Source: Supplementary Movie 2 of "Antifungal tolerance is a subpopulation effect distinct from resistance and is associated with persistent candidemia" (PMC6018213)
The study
The authors compare how clinical isolates of the yeast Candida albicans respond to fluconazole, a widely used antifungal drug, at concentrations above the minimal inhibitory concentration (MIC), using disk, broth, colony and single-cell growth assays.

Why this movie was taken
It is one of four time-lapse movies, each of a different strain in the same drug. This one shows strain AM2, which has intermediate growth inside the inhibition zone in disk tests. Log-phase cells were put in liquid casitone medium with 10 µg/ml fluconazole, about 20-fold above their MIC, in concanvalin A-coated glass-bottomed wells at 30 °C. Single grey-scale panel, no fluorescent marker; 10× objective. The methods give one image per hour for 48 h; the movie has about 35 distinct frames, and the exact time span shown is not stated. No clock or scale bar is visible in the first and last frames.

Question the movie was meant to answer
What do individual cells and their progeny do over time in this drug concentration, and do they all behave alike?

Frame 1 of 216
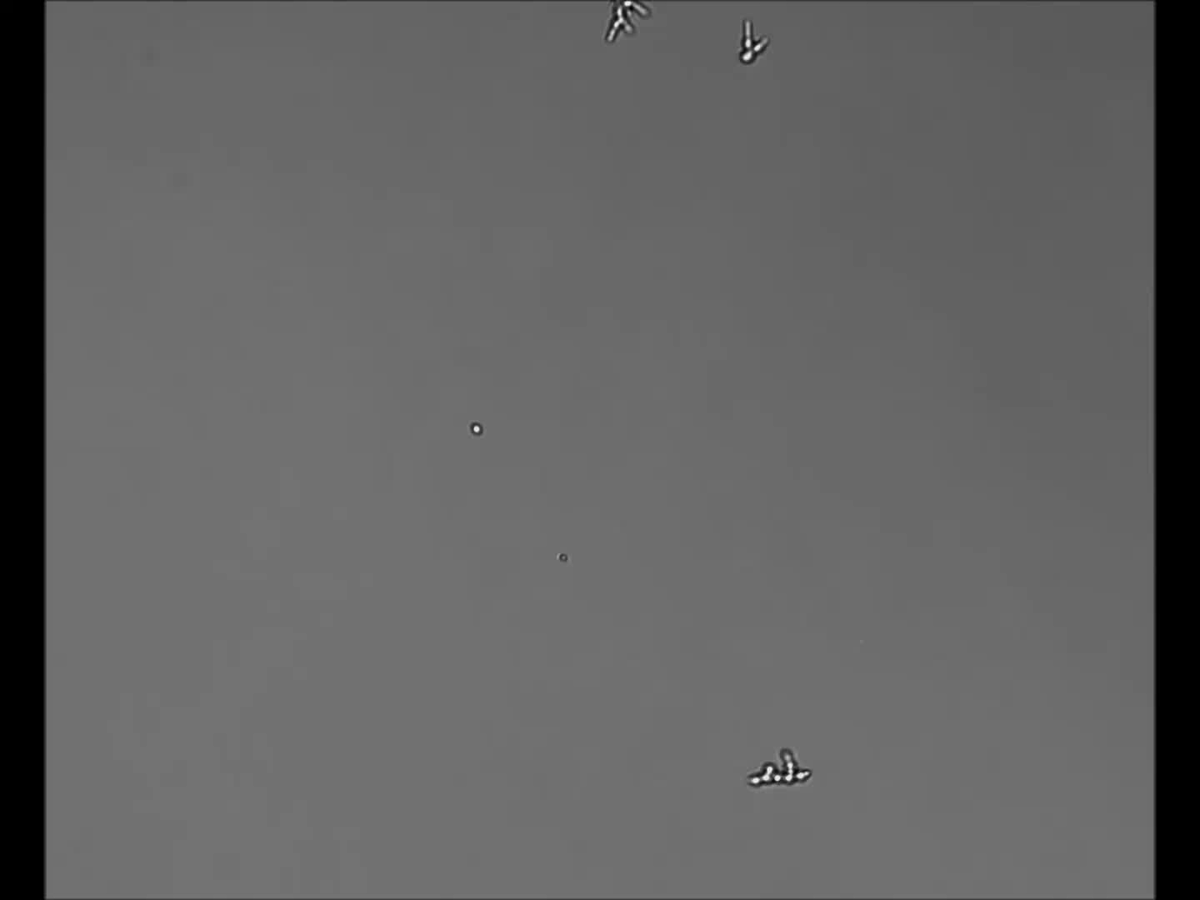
Candida albicans grows by budding: a mother cell pushes out a daughter, a septum closes between them, and the two separate or stay joined as branching chains. Each new bud needs membrane, and membrane needs ergosterol. Fluconazole blocks Erg11, the lanosterol demethylase in that pathway, so cells run short of ergosterol and accumulate abnormal sterols. In other work this usually slows or stops division rather than killing outright, and some cells keep dividing slowly above the MIC. Here AM2 cells sit in about 20-fold MIC, and because so few founders are in view, their progeny can be followed as separate lineages while they stay apart, although one group is already cut by the edge of view.

The population already looks mixed at the start. One founder is a single round, refractile, unbudded yeast cell. Three others are small groups of joined cells: two have elongated arms radiating from a common base, and one is a short chain with side buds. These groups have evidently budded without fully separating, and their elongated shape suggests pseudohyphal-like growth, though one frame cannot say whether this predates the drug. A much smaller, faint ring may be a tiny cell or debris. Brightness here reflects refraction, not viability, so only later growth will show which founders can still divide.

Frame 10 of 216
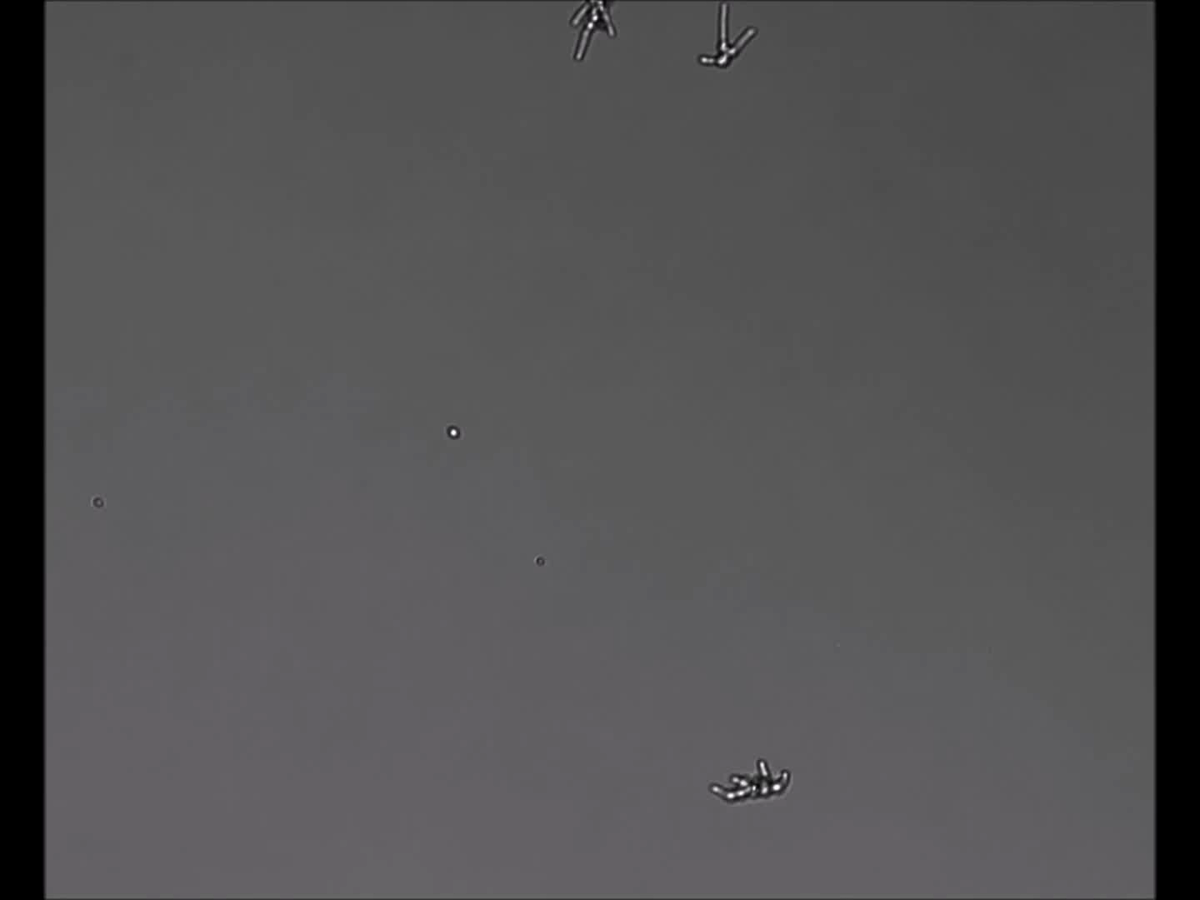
The three joined groups are still growing in the drug, while the single round founder has not budded. In the V-shaped group, the upright arm is about half again as long, the side arm has roughly doubled, and a third arm now extends from the base. The group beside it has lengthened its arms, and the chain has spread with longer side branches. Growth directed to the tips, with daughters staying attached, fits continued pseudohyphal-like growth, though at this magnification true hyphae cannot be excluded.

This early growth does not yet show tolerance. Fluconazole stops new ergosterol synthesis but leaves existing membrane sterol, so cells can probably keep growing until it is diluted among their progeny. The round cell may be lagging, arrested or dead. The small faint ring is also unchanged. A similar ring has appeared far from any group, so it more likely settled from the medium than budded here.

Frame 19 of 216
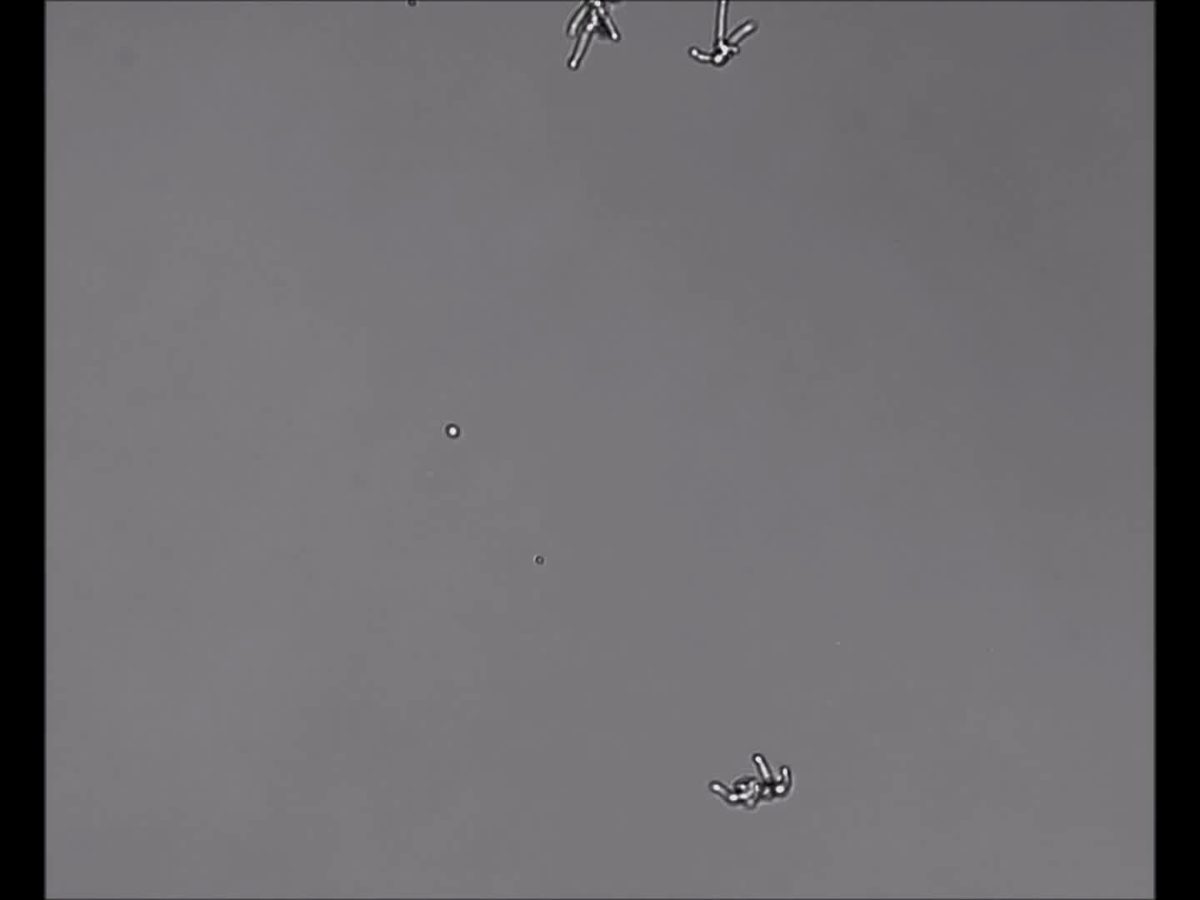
The three joined groups keep growing in the drug, but less over this image step than over the one before: the chain's outline expands by about a quarter, after about two-fifths. In the V-shaped group, the upright arm reaches the edge of view, so its length can no longer be judged; the shorter side arm extends and curves upward, and a short new branch, probably a bud, appears beside the common base. The neighbouring group's lowest arm and the chain's upright branch are each a little longer, and a faint new body appears under the chain. Slower extension would fit ergosterol being diluted into new membrane while Erg11 stays blocked. In other work, filaments kept a nearly normal extension rate for the first hours in fluconazole and lost about 40% of it by 4 h (PMC10746211). A single image step is too little to establish a slowdown here, and a lighting change between the images could bias the outlines. Several tips look rounder, which could be early swelling or budding, though a focus change could also produce this.

The single round founder remains unbudded, so lineages still differ in whether they grow. The outlying faint ring has gone, supporting the earlier reading that it was loose material or an unattached cell rather than progeny.

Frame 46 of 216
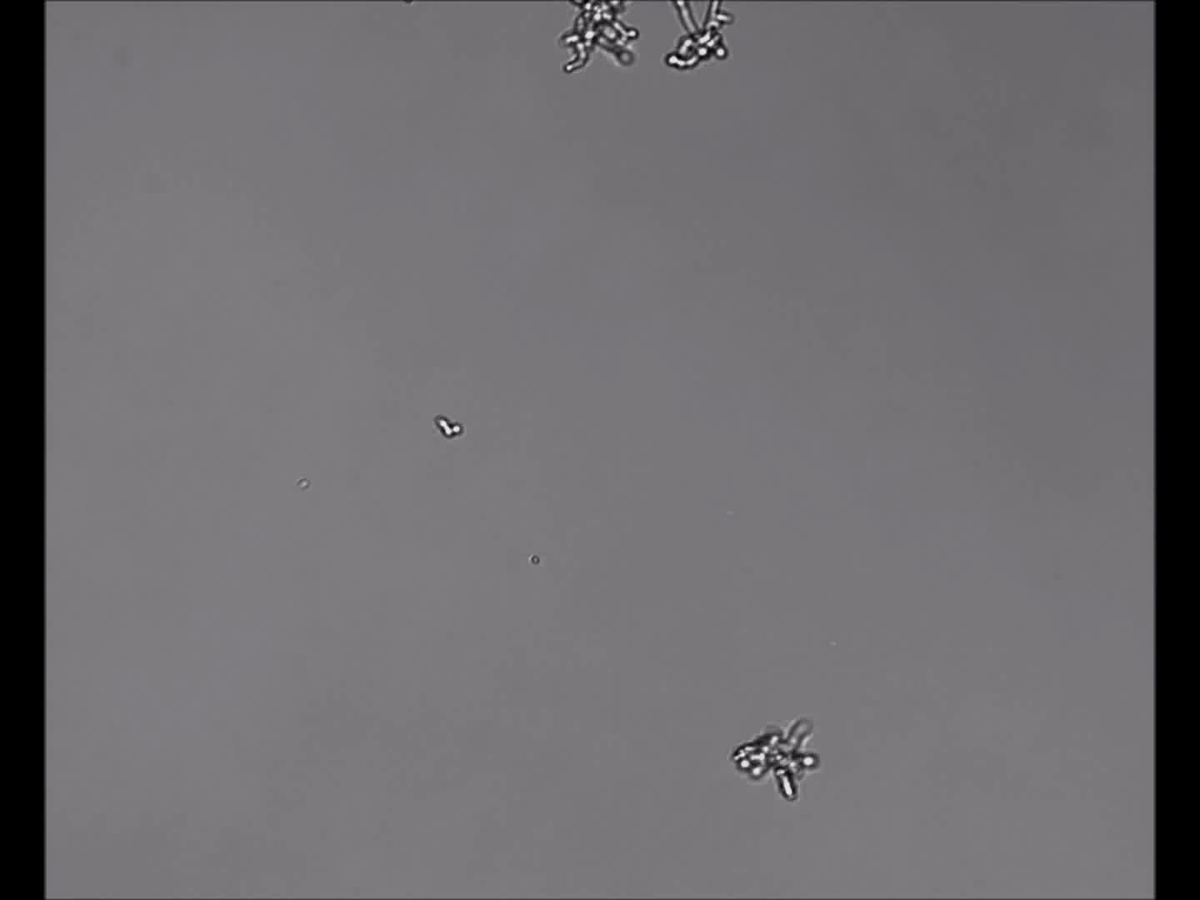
The round founder was lagging, not dead or permanently arrested: it has now begun dividing in the drug. It first becomes slightly oval, then elongates, and is now a bent, three-lobed group, probably a mother with two attached buds or daughters. The lineages therefore differ in when they start growing, perhaps because this cell entered the drug in a different physiological state.

The three older groups keep adding cells, but more of their growth now goes into short, rounded side buds along the arms and around the bases than into longer arms. The chain has become a compact, branched cluster. It has also turned over, with one arm out of focus, so its apparent arm lengths cannot be compared. Daughters remain attached, consistent with incomplete separation. The slower arm extension noted earlier thus did not mean growth was stopping. Continued budding could reflect tolerance, but residual ergosterol could still be supporting it. The small ring has not grown or budded.

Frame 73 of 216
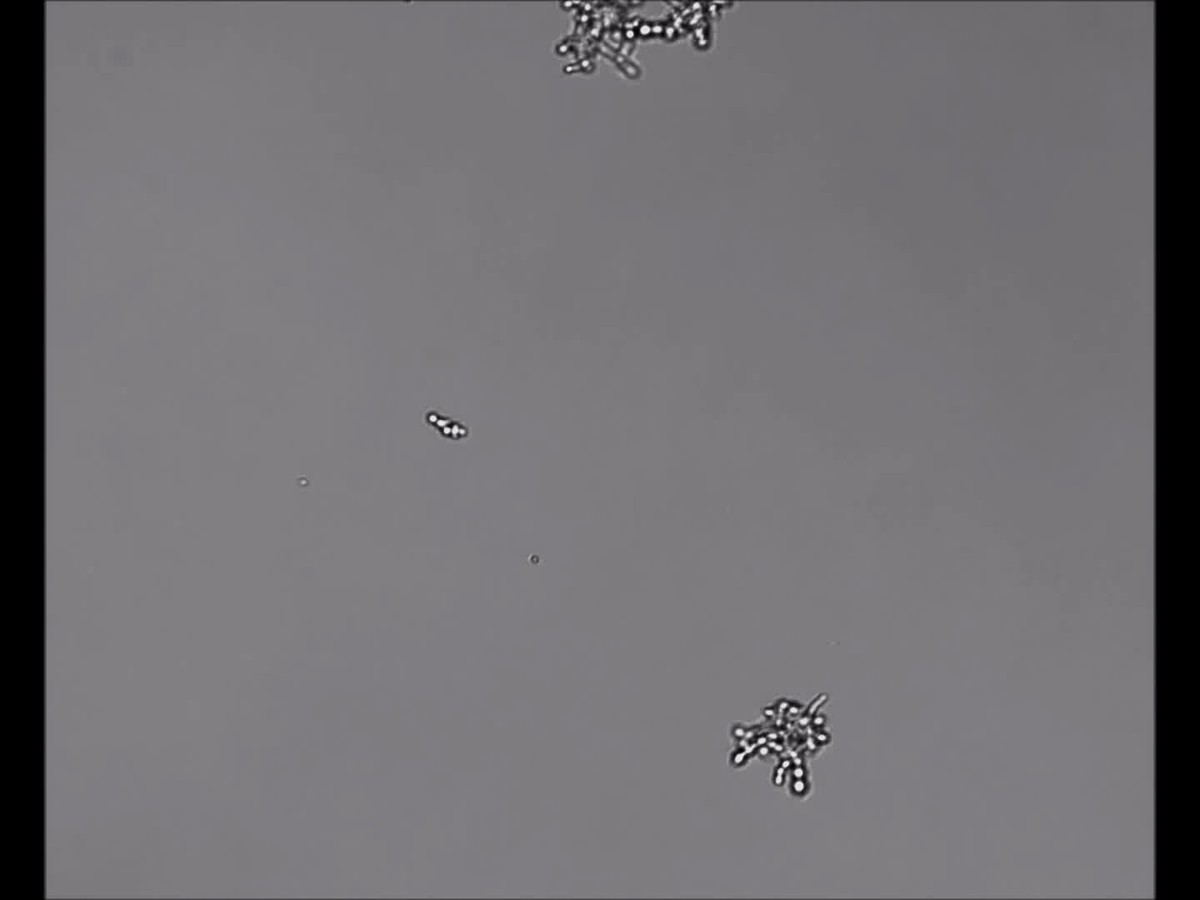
All four lineages keep dividing in the drug, and new cells are increasingly round and yeast-like rather than elongated. The late-starting founder's group grows from three lobes to a short chain of about five or six bodies, nearly one doubling over three images, while its outline enlarges by about half. Whether that is slow depends on the image spacing: untreated cells filmed in other work took about 2.5 h from bud to bud (PMC3958355). The former chain becomes a wider cluster, with rounded buds around its core and along its left arm. Its lower arm changes from a smooth rod to a beaded one with a swollen end cell, perhaps through septation and rounding, though tilt or focus could contribute. One slender arm stays unbudded, so cells within a lineage also appear to differ.

A bridge now joins the two neighbouring groups. The V-shaped group's own curved arm probably forms it: that arm pointed away from the gap in one image and spans it in the next, touching buds on its neighbour. It first looks rod-like and then resolves into a string of round cells.

This much budding does not yet separate tolerance from leftover ergosterol. In the same drug, a cluster of strain P87, which grows little inside the inhibition zone, enlarges at least as much by the matching image before it later stops. Cells here may be dividing on altered sterols, residual Erg11 activity or stored ergosterol, none of which is visible.

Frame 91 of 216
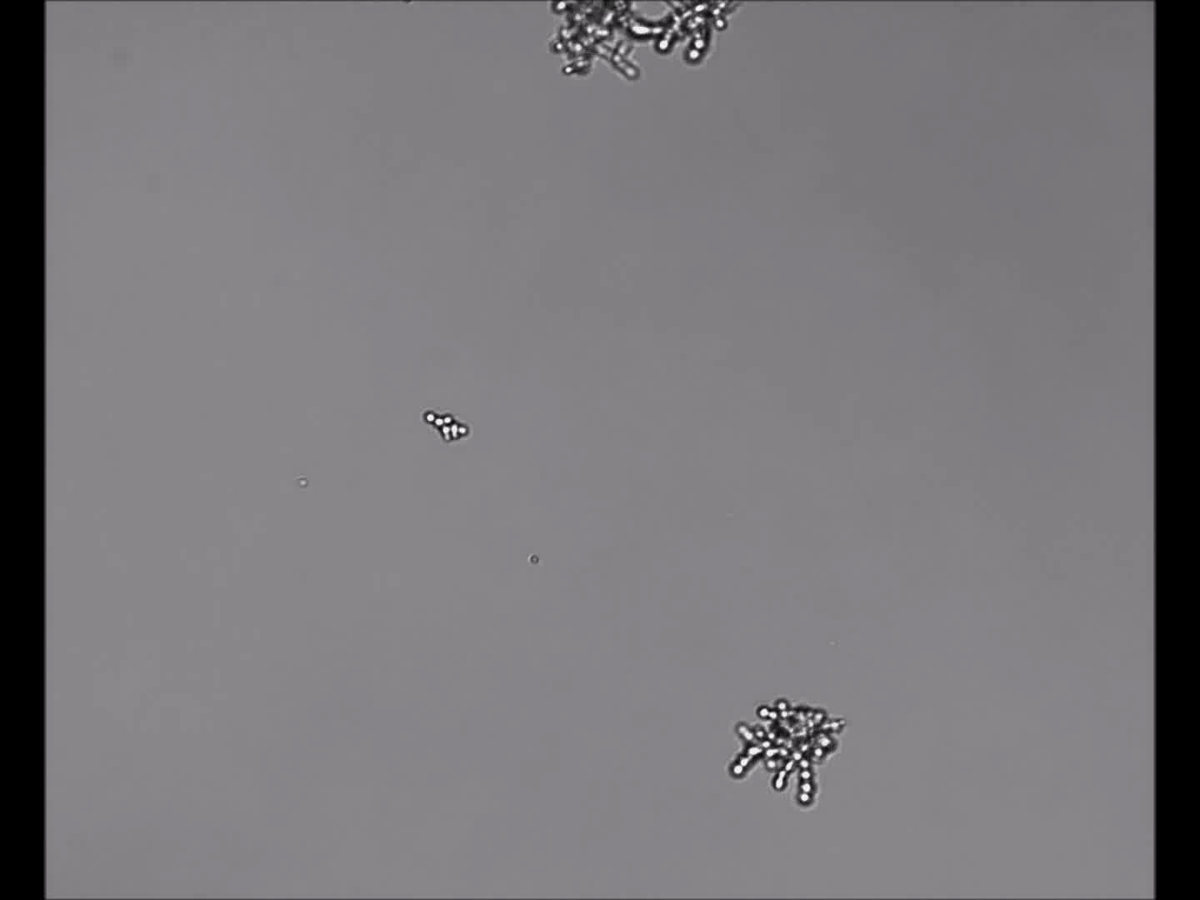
All four lineages keep dividing in the drug, mostly by adding rounded cells that stay attached. The late-starting founder's group goes from five or six bodies to about seven or eight, with new buds on its sides. That is about a third more material over two images, well short of a doubling but in proportion no slower than the cluster derived from the chain, whose outline expands by about a fifth while some of its cells stack out of sight.

In that cluster, the lower arm lengthens slightly and its large end cell gives way to a row of similar round cells. The earlier swelling was therefore not lasting enlargement; it was probably a budding or elongating end cell, perhaps exaggerated by tilt. The slender arm swings sideways as the cluster expands and ends up with an uneven tip, possibly its first bud. Its apparent shortening may only be tilt.

Among the two neighbouring groups, the right-hand one extends beaded arms. The bridge between them persists but bows, as expected if growing branches push on attached cells. The small ring is unchanged.

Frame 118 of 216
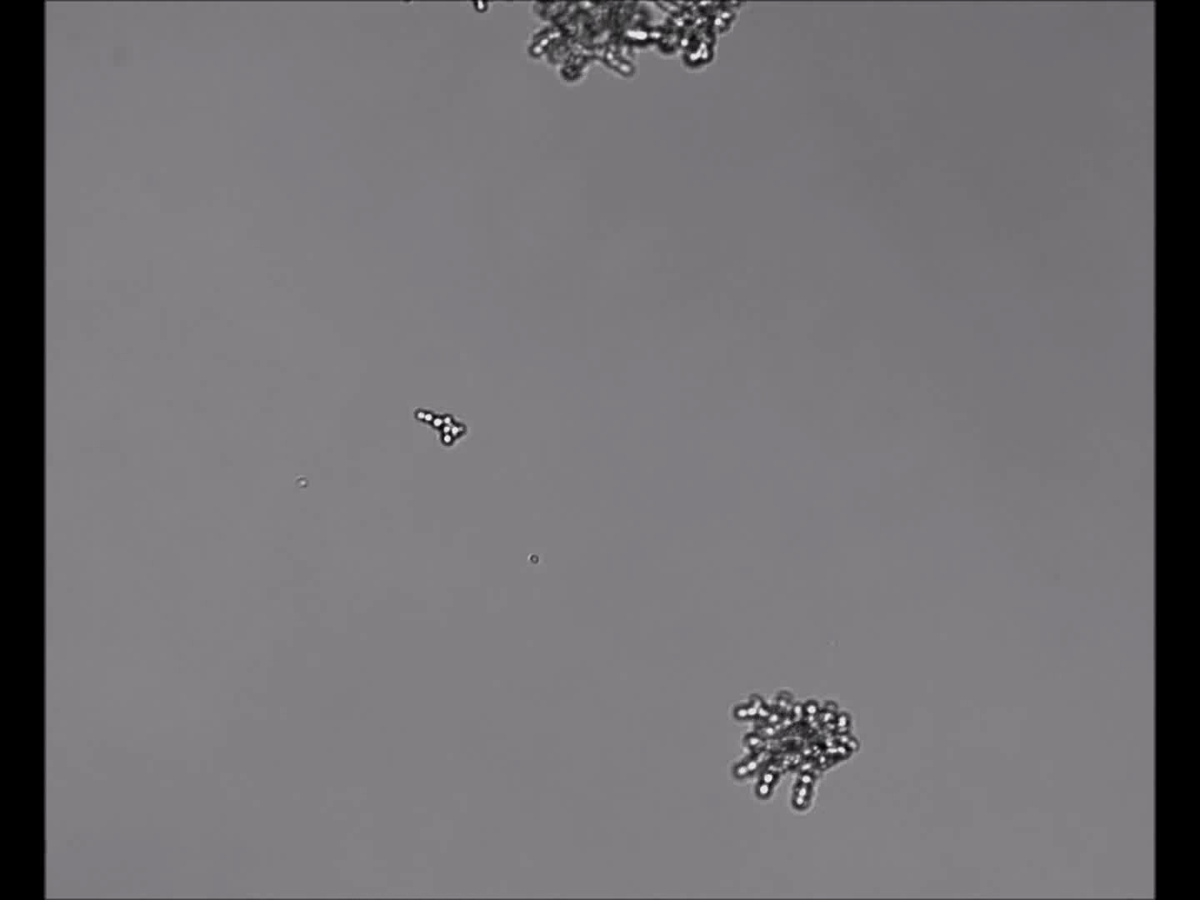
The older lineages keep dividing in the drug, while the late-starting founder's lineage falls further behind. It gains perhaps one cell over about three images, at the end of its chain, so its division is slower than before; one hidden by overlap could be missed.

The cluster derived from the chain fills the gaps between its arms with rounded cells and adds a new beaded arm, while its longest arm barely lengthens. Its core darkens and blurs, probably because cells are piling up in depth. The slender arm first gains a rounded tip and then merges into the budding edge, supporting a first bud there. The two neighbouring groups thicken around their bridge, yet one smooth arm there stays about the same length without visible buds, so cells within a lineage still differ.

A short chain of about five cells briefly lay beside the cluster, then was gone. It may have broken off or drifted past, but no arm visibly lost a matching piece. Loose chains like this could seed growth elsewhere, so lineages may not stay fully separate.

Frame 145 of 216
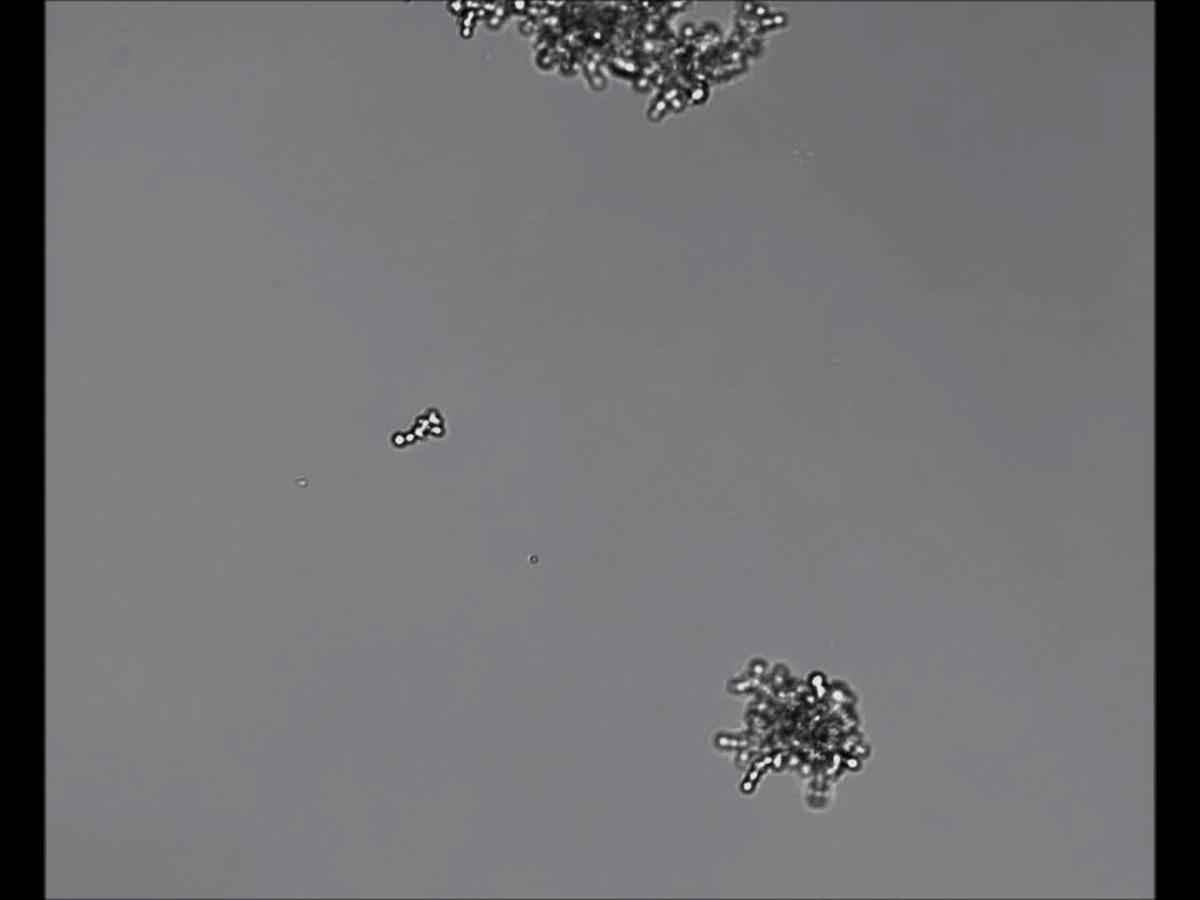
The late-starting founder's lineage slows in the drug but does not stop, while the older groups keep adding cells. Its group shows about eight bodies throughout, yet its outline still expands by about a fifth over three images, mainly as the small cell at the chain's end fills out to full size, so growth continues even though few new buds can be counted. In the last image the group pivots as a unit, probably around a weak attachment to the concanavalin A, and overlap could hide a bud. Nutrient exhaustion is an unlikely cause of the slowing, because the larger clusters in the same medium expand faster. After roughly three doublings, its cells may have diluted their sterol reserve, or they may simply be between rounds of budding.

The cluster derived from the chain widens by nearly half and its core darkens further, consistent with growth in depth. One lower arm goes out of focus as another, a curved row of about five cells, comes into focus, so the cluster has probably tilted; that arm need not be new. This continued expansion now argues against leftover ergosterol alone: in the same drug a cluster of strain P87 has almost stopped enlarging by the matching images. The two neighbouring groups now form one dense mass with branching, beaded edges, and a budding chain beside them extends into view. The small ring remains unchanged.

